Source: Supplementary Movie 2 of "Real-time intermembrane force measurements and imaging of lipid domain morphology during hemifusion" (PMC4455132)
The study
The authors press two supported model lipid bilayers together in a Fluorescence Surface Forces Apparatus, which measures force and membrane thickness while imaging lipid domains. There are no cells or proteins.

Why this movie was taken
It is the continuous recording behind a time series of one contact (sample 2, contact 1) just after high compression (F/R = 1,150 mN/m). Each bilayer has an inner DPPE layer on mica and an outer layer of DOPC, brain sphingomyelin and cholesterol (1:1:1) with 1% Texas Red-DHPE, in calcium-containing buffer at room temperature. The dye prefers the liquid-disordered phase (Ld, rich in DOPC) over the liquid-ordered phase (Lo, rich in sphingomyelin and cholesterol). Both bilayers are seen superimposed from above: when they are close but not yet compressed, dark means Lo over Lo, grey Lo over Ld, and white Ld over Ld. Newton's interference rings can also appear. Single greyscale panel, 0 to 8 min, played 20 times faster than real time; no clock or scale bar is seen in the first and last frames.

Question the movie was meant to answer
Does the pattern of lipid phases in and around the contact change under sustained load, and if so where and how fast?

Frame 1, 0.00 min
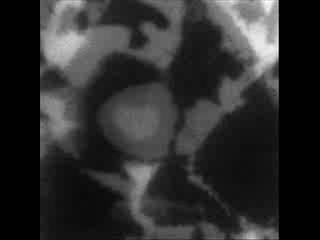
Two supported bilayers are being pressed face to face. On each, a tightly packed DPPE layer anchors the membrane to mica, while the outer, facing monolayer of DOPC, sphingomyelin and cholesterol demixes into Lo and Ld domains. Lipids diffuse within these fluid outer layers, and domain boundaries can move under line tension. Load thins the membranes and, with enough stress, exposes hydrophobic tails, so the outer monolayers can merge (hemifusion). Ld, being softer and more loosely packed, should yield more readily than Lo. The experiment asks whether holding the load redistributes the phases, and whether that happens inside the contact or beyond it.

At this start, just after compression, both phases are present as large domains. Broad dark areas fit Lo facing Lo, intermediate bands fit Lo facing Ld, and the brightest patches near the periphery fit Ld facing Ld. Thin Ld-containing strands run between the large Lo areas, with a bright wedge just below the central patch. That rounded patch, with its brighter core and dark collar, is probably the flattened contact. Its graded brightness could mean dye-bearing Ld lipid there, but thinning, hemifusion or Newton's interference could also alter the signal, so one frame cannot establish its phase or whether hemifusion has occurred.

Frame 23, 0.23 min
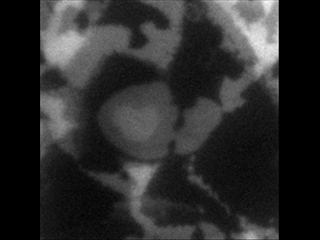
The contact patch joins the neighbouring Ld-containing lobe almost at once. At the start a dark Lo gap runs the whole way between them. Within about the first five seconds a narrow grey bridge crosses its middle, and by 0.23 min the bridge carries roughly three-quarters of the lobe's signal above Lo, leaving one Lo remnant above it and another below. Merging shortens the Lo/Ld boundary, so line tension probably drives it, perhaps helped by Ld lipid squeezed sideways by the load. The opening images are coarsely compressed, so the exact second is uncertain, but the persistent bridge is not just blur: comparable dark gaps elsewhere become darker as detail improves.

The lobe's far end still touches the next Ld-containing domain outward. Inside the patch, the bright core and collar persist, and the more distant domains and thin strand stay in place. Their ragged edges survive although line tension should round them, probably because coupling to the supported DPPE layer slows or pins them. A bridge shows continuity in at least one membrane, not hemifusion.

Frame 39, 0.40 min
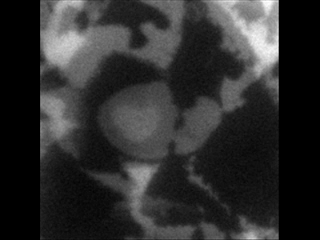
The new bridge between the contact patch and the lobe holds over these ten seconds, while neither phase visibly gains ground elsewhere. The Lo remnants above and below the bridge keep their shapes, the lobe still touches the next Ld-containing domain outward, and the thin Ld-containing strand beyond stays continuous. After the quick joining, this pause would fit drag from the supported layer, which makes the boundary relax slowly once the first contact is made.

The dim collar and brighter core of the patch persist, the core already carrying a shallow notch in its upper edge. The irregular edges of the nearby Ld-containing domains also survive, which again fits pinning. The steady core-to-collar difference does not yet tell us its cause. A lasting difference in phase, membrane thickness or optical interference would look like this, but so could a dye gradient, because diffusion across a wide contact may take minutes.

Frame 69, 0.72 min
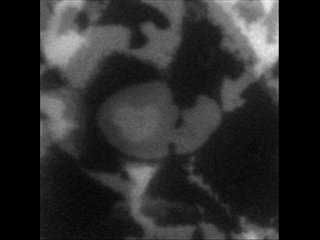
The lobe changes partners: already bridged to the contact patch, it now parts from the next Ld-containing domain outward. Its far end still touched that domain at 0.40 min; from about 0.5 min a dark Lo line opens between them and persists, and the freed end becomes rounder. Rounding the lobe's tip shortens its boundary, so line tension probably drives the split, although Lo lipid moving into the neck would also do it. Ld edges here can therefore move within seconds; pinning slows them but does not lock them.

On the patch side, the bridge persists and brightens slightly, with a Lo remnant on either side. The upper remnant starts to narrow near its mouth, as if a second crossing is beginning there.

Inside the patch, the notched core keeps its outline and loses only a little contrast with the lobe. Dye redistribution, thinning or interference could each do this. Domains farther away barely move, so the response is local, and hemifusion is not shown.

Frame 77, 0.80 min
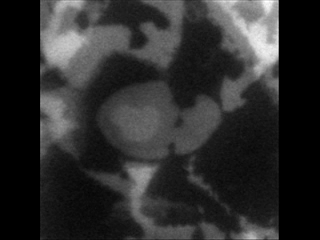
Ld lipid is closing a second crossing between the contact patch and the lobe, above the first bridge. The mouth of the upper Lo remnant brightens, so that remnant is nearly cut off from the bulk Lo, while the remnant below the bridge stays open to it. Pulling this narrow Lo tail in shortens the boundary, as line tension would. The change is small over these five seconds, but it continues the narrowing seen before, and after the quick first contact such slow widening would fit drag from the supported layer beneath.

The lobe's outer end stays parted from the next domain. The core keeps its notched form. Its edge looks crisper, but the whole field brightens and sharpens at the same moment, probably through illumination, focus or encoding, so that does not show dye-bearing lipid gathering there. Hemifusion remains unproven.

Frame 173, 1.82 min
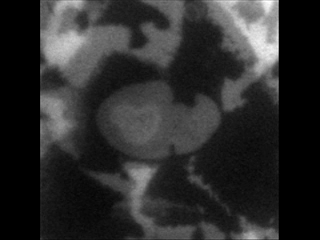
The contact patch and its neighbouring lobe consolidate into one continuous Ld-containing region. The second crossing completes, so by about 0.9–1.0 min the upper Lo remnant is a small enclosed island; it then shrinks and fades in place, and is essentially gone by 1.8 min. Once surrounded, it had no Lo path out, so its sphingomyelin and cholesterol probably dissolved into the Ld phase and diffused to larger Lo domains, as in Ostwald ripening. Small, strongly curved islands lose lipid fastest. The lower Lo notch still joins the bulk Lo and largely persists.

Inside the patch, the notched core spreads outward while its middle dims, ending as a slightly darker interior inside a faint arc; the lobe itself hardly changes. Dye moving outward, thinning, a spreading hemifused zone or interference could each produce this, so hemifusion stays unproven.

Beyond the merged region, the parted Ld-containing domain draws back slightly and its Lo gap to the lobe widens, so Lo is gaining just outside. Domains farther out keep their edges.

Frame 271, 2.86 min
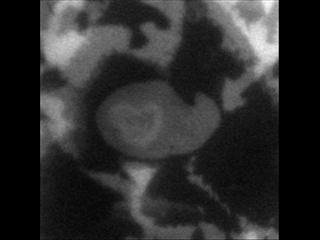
The merged Ld-containing region is smoothing its outline: line tension probably drives Ld lipid into the concave corners of the old junction and pushes Lo back. The lower Lo notch, which had largely persisted, shallows gradually and by 2.86 min is almost flush, leaving only a faint dark speck. From about 2.5 min the patch-side corner of the upper notch also fills in, turning a flat-bottomed bay into a narrower wedge. The lobe's pointed tip beside it hardly moves, so pinning probably still holds parts of the edge.

Inside the patch, the core's interior falls to about the brightness of the lobe, and the faint arc becomes a clearer, indented ring that keeps creeping outward. Dye-bearing lipid may be leaving the centre, perhaps as the membranes thin or begin to hemifuse. The indented shape fits a simple circular Newton's ring poorly, but thickness-dependent interference remains possible.

The Lo gap to the nearest outer Ld-containing domain widens a little more. The distant domains and thin strand barely change.

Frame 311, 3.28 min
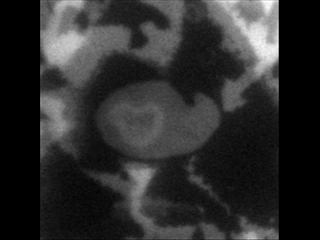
The merged Ld-containing region continues its slow smoothing, with Lo giving way at the old junction. The last speck of the lower Lo notch disappears by about 3.0 min, so that side of the boundary is now a continuous curve. On the opposite side, the patch-side edge keeps bulging into the upper notch and narrows it to a short slit, while the lobe's tip hardly moves. One-sided filling again fits line tension acting against local pinning, although load-driven spreading of Ld lipid from the contact would also advance the patch side first.

Inside the contact, the centre continues to dim and is now darker than the lobe as well as its own rim. The ring keeps its upper indentation and moves slightly outward. A spreading region of dye-poor, thinned or hemifused membrane would behave this way, but a shifting thickness profile could move an interference band similarly. Hemifusion remains unproven.

The neighbouring Ld-containing domains and strands outside the contact hold their outlines, including the ragged ones, so visible phase change remains local.

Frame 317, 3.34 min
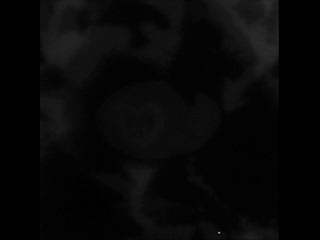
The two bilayers keep their phase arrangement over these few seconds. What drops is the light, not the membrane's dye. Texas Red signal falls several-fold at about 3.3 min, and it does so together in the contact, the distant Ld domains and the strands. Lipid diffusion, thinning or hemifusion could not dim domains far outside the contact so abruptly and so evenly, and bleaching should be more gradual. Reduced excitation or exposure is the likely cause.

Once brightened, the merged Ld-containing region still has its smooth lower edge, its narrow Lo slit and the lobe's pinned tip, and the neighbouring Ld domain remains separated by Lo. The dimmer centre and indented ring also persist, but both a dye-poor or thinned region and an interference band would survive weaker illumination, so the ring's origin and hemifusion stay unresolved. Slow relaxation at the boundary probably continues, but too little to see in this time.

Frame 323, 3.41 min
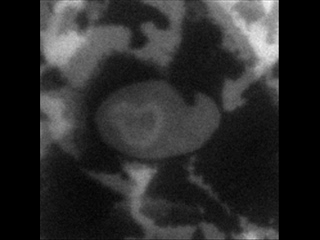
The bilayers keep the same phase arrangement, and their Texas Red signal returns within about four seconds in the contact, the distant Ld-containing domains and the strands alike. Bleached dye could not recover together across separate domains, so this supports the earlier reading that the illumination or exposure dropped while the dye stayed in the membranes.

The merged Ld-containing region keeps its smooth lower edge, and the narrow Lo slit still indents its upper edge beside the lobe's pinned tip. Lo still separates the lobe from the outer Ld-containing domain it parted from at about 0.5 min. That gap has been widening slowly rather than closing, so the two are a finished separation, not a merger held up by pinning.

Inside the contact, the indented ring still surrounds a dimmer centre. It therefore outlasts the intensity change and belongs to the contact, whether as dye-poor or thinned membrane or as an interference band. Hemifusion remains unresolved.

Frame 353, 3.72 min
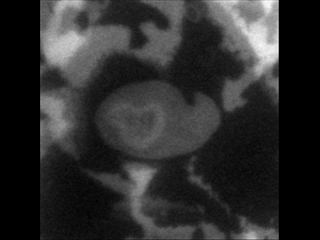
The contact interior keeps changing while the phase boundaries move very little over these 18 seconds. The ring's centre continues its steady decline and loses a few per cent more of its signal relative to the lobe, with the dim interior reaching slightly further inside the ring. That fits dye-bearing lipid still leaving the centre, a spreading thinned or hemifused zone, or a slow thickness change shifting an interference band.

The merged Ld-containing region keeps its smooth lower edge, and the Lo slit beside the lobe's tip neither closes nor retracts clearly. Filling of the old junction is slow, probably because the remaining edges are pinned or dragged by the supported layer. The Lo gap between the lobe and the outer Ld-containing domain stays open.

The Ld-containing domains and strand outside keep their positions over this short interval, so any rearrangement there is slower still, and hemifusion stays unresolved.

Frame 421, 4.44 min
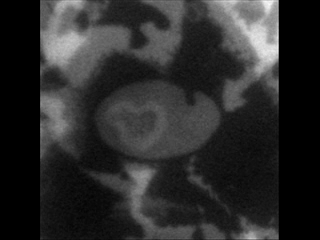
The contact interior keeps remodelling while the surrounding phases stay nearly still. The dim centre continues to darken and widen, so the indented ring becomes a distinct heart-shaped band with a sharper cusp on its upper side. The band moves outward together with the edge of the dim centre, as a spreading front would, and the cusp advances less than the shoulders beside it. The load may be thinning the membranes or driving dye-bearing lipid outward from the centre. A simple Lo/Ld boundary would tend to round off such a cusp, so uneven thickness or local pinning is more likely to shape it. A spreading hemifused zone or a shifting interference band could look the same.

At the old junction, the patch-side edge of the Ld-containing region creeps forward, making the Lo slit slightly narrower and steeper-sided, while the lobe's tip stays put. Relaxation there has slowed but not stopped. The neighbouring Ld domain remains separate, and the more distant domains hold their positions, so the response is still local.

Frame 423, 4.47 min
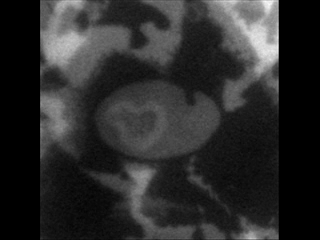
The bilayers show no resolvable change over these two seconds: the heart-shaped band keeps its cusp and dim centre, the Lo slit stays open beside the lobe's pinned tip, and the thin Lo gap to the neighbouring Ld-containing domain remains closed to Ld lipid. The outer domains and strand also stay in place.

This is what the slow remodelling of the last minute predicts, since the centre took tens of seconds to darken visibly. The interval therefore only rules out a sudden step, such as a fast-spreading hemifusion front or a rapid collapse of the slit. Lipids probably keep diffusing within each phase, and thinning or outward movement of dye may continue beneath the contact, but too slowly to see here. The band's origin and hemifusion remain unresolved.

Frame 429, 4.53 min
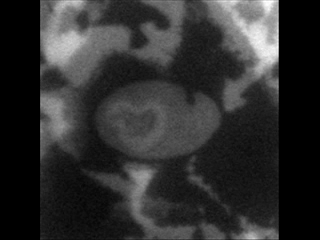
The bilayers keep their phase arrangement over these four seconds, with no boundary clearly advancing. Lo still separates the lobe from the outer Ld-containing domain, and the Lo slit remains open beside the lobe's pinned tip. The slit looks slightly shallower and fainter, but the whole field, dark Lo included, brightens by nearly a tenth at the same moment and some edges soften, so a change in exposure, focus or encoding explains this better than Lo retreating.

Inside the contact, the heart-shaped band and its cusp persist. The dim centre looks a little smaller on the side away from the lobe, reversing its earlier widening, but this appears in the same step as the general brightening, and the centre's signal relative to the lobe does not rise. I would therefore not call it remodelling. Hemifusion remains unresolved.

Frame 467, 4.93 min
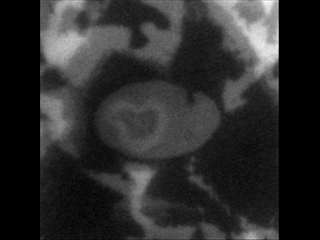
The slow remodelling inside the contact continues while the phase boundaries around it stay nearly still. The dim centre again reaches its earlier extent on the side away from the lobe by about 4.7 min, so its apparent shrinkage was tied to the passing change in the image. The centre no longer darkens relative to the lobe, staying at roughly three-quarters of the lobe's signal, yet the dim zone widens slightly in most directions and the band moves outward with it. A zone of fixed brightness growing behind a moving rim suggests a front advancing between two membrane states, such as intact and thinned, dye-poor or hemifused, more than dye simply draining from the centre; a drifting interference band remains possible. The persistent cusp again suggests uneven thickness or pinning.

At the old junction, the Lo slit stays open beside the lobe's pinned tip, and Lo still separates the lobe from its Ld-containing neighbour. The outer domains show no resolvable movement over this half minute. Hemifusion remains unresolved.

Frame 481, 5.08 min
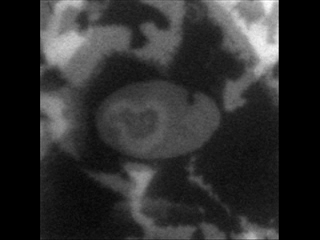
The contact remodels too slowly for much to show in these nine seconds, and the phases outside it stay put. The dim centre and its band keep their size within a per cent or so, with the two shoulders standing clear on either side of the cusp. This is what a front creeping outward over minutes predicts, and it rules out a sudden jump in the spread of thinned, dye-poor or hemifused membrane. The lasting cusp suggests that whatever is spreading is held back there, probably by local pinning or uneven thickness. A drifting interference band could still produce the same outline.

At the old junction, the Lo slit looks slightly narrower, mainly because the patch-side edge creeps forward while the lobe's tip stays fixed. The step is small and the image is a little crisper, but it continues the earlier trend of one-sided filling. Lo still separates the lobe from its Ld-containing neighbour, whose ragged edge has not rounded. Hemifusion remains unresolved.

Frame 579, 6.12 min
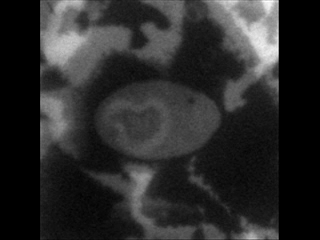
The Ld-containing region finishes closing the old junction by pinching off its last Lo slit. The slit narrows slowly until about 5.8 min. Then Ld lipid bridges its mouth, and by 5.95 min a small Lo island is enclosed, which is more compact by 6.12 min. The sudden step after minutes of creep fits line tension: once the two edges meet, the strongly curved new boundary relaxes quickly into a smooth oval. The lobe's tip disappears into this outline, so its pinning only delayed relaxation. The trapped sphingomyelin and cholesterol now have no continuous Lo route out, so the island will probably dissolve, as the first one did.

Inside the contact, the dim centre keeps its brightness and expands steadily, toward the lobe as well as away from it, with its band moving outward. The upper cusp advances more slowly and a second inward kink below remains. Patchy local resistance to thinning or hemifusion could shape this, but interference remains possible.

Just outside, the nearest outer domain and the bright wedge each draw back slightly, widening the Lo around the oval; farther domains barely move.

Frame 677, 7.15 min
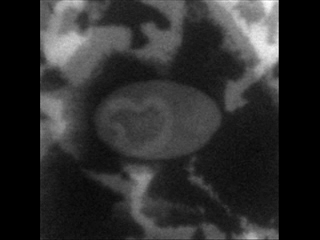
The Ld-containing region absorbs its last Lo island, as expected after pinch-off. The island shrinks in place from 6.12 min, is only a faint speck by about 6.6 min and is no longer distinguishable by about 6.9 min. Shrinkage without drifting to the edge fits dissolution: sphingomyelin and cholesterol probably enter the surrounding Ld phase and diffuse to bulk Lo. It takes roughly a minute, like the first island, and supports that reading.

The region is now a smooth, uninterrupted oval. Line tension alone would favour a circle, so drag or the shape of the loaded contact probably holds it elongated.

Inside, the dim centre keeps expanding at its earlier pace, about 2% of the oval's length per minute toward the former lobe, and the band moves outward with it. The cusp lags behind and the lower kink becomes a slender inward hook, as if the advancing zone is wrapping around resistant spots. That fits locally hindered thinning, dye loss or hemifusion, although interference remains possible. Outside, the ragged Ld domains stay separate, and the Lo gap to the nearest one widens a little more.

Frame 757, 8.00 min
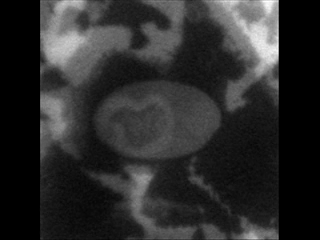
The outline of the contact region has settled, but its interior has not. With the last Lo island gone, the Ld-containing region keeps its smooth oval over these 51 seconds and does not round toward a circle, so drag or the shape of the loaded contact probably still outweighs line tension.

Inside, the dim centre goes on spreading at its earlier pace, most clearly toward the former lobe, with the band moving ahead of it. The cusp advances more slowly, and the slender hook blunts into a broader inward bulge. Lipid or membrane thickness evening out around a resistant spot would fit, but a shifting interference band could do the same. Hemifusion remains unproven by these images alone.

The outer Ld domains stay ragged, and the nearest one draws back a little more. Across the eight minutes, sustained load therefore accompanied local change: a bridge formed within seconds, the lobe left its outer neighbour at about 0.5 min, enclosed Lo islands disappeared over roughly a minute each, the dim zone spread throughout, and the Lo surrounding the contact widened.

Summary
Each bilayer carries a fluid outer monolayer of coexisting Lo and Ld domains over a DPPE layer anchored to mica. Line tension favours shorter phase boundaries, while coupling to the support probably drags or pins them.

The central patch, probably the flattened contact, bridged a narrow Lo gap to the neighbouring Ld-containing lobe within the first seconds. From about 0.5 min the lobe parted from the next domain outward. The merged region then shed its Lo intrusions: one island, enclosed by about 0.9–1.0 min, vanished by 1.8 min, the lower notch filled by 3.0 min, and the last slit pinched off at 5.8–5.95 min, its island fading by about 6.9 min. A smooth oval remained.

Meanwhile the patch's bright, notched core spread outward from the start as its middle dimmed. By about 4.6 min the centre had levelled off at roughly three-quarters of the lobe's signal, yet the dim zone kept growing behind a brighter band to the end. Far Ld domains kept their brightness, so bleaching cannot explain this; dye loss, thinning, hemifusion or interference could. The fall and recovery in signal at 3.3–3.4 min was an illumination or exposure change.

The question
Yes: the phase pattern changes under sustained load, mainly in and immediately around the contact. The frames from 0.00 to 1.82 min show the patch and lobe joining and the first Lo island dissolving. The frames at 3.41, 4.93 and 8.00 min show the boundary smoothing into an oval while the dim centre spreads. Joining took seconds, each enclosed island about a minute, and the rest several minutes. Just outside, the nearest Ld edges drew back and the Lo surround widened; farther domains and the thin strand largely keep their shapes.

The movie answers where and how fast clearly, but why only partly. It shows neither force nor thickness, has no unloaded control, and superimposes both bilayers, so load cannot be separated from ordinary relaxation, nor hemifusion established.

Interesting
1. The oval's boundary becomes smooth while nearby Ld edges stay ragged (8.00 min). Contact may free lipids from pinning, or load may drive their flow. I am confident of the contrast, unsure of the cause. FRAP inside and outside the contact, with and without load, would test it.

2. The dim zone advances steadily, about 2% of the oval's length per minute toward the former lobe, while an upper cusp moves about half as fast and a lower hook forms, then blunts (4.93, 8.00 min). A growing zone of constant brightness behind a rim suggests a front with local resistance. In the second contact of the same sample (Supplementary Movie 3) a dim, bright-rimmed zone spreads over nearly the whole contact, and the authors' thickness movie (Supplementary Movie 1) is described as hemifusion spreading from the centre outward. Both make hemifusion a good candidate without proving it here. Imaging at a second wavelength would shift an interference band but not a lipid boundary; thickness maps and a different dye on each bilayer would help.

3. The Ld edges facing the contact retreat: the nearest outer domain by about 6% of the oval's length over the movie, the bright wedge and the facing band by about 3–4%. Displaced Lo lipid may accumulate around the contact. I am fairly confident of the retreat, unsure of its cause; boundary tracking in repeat contacts and unloaded controls would test it.

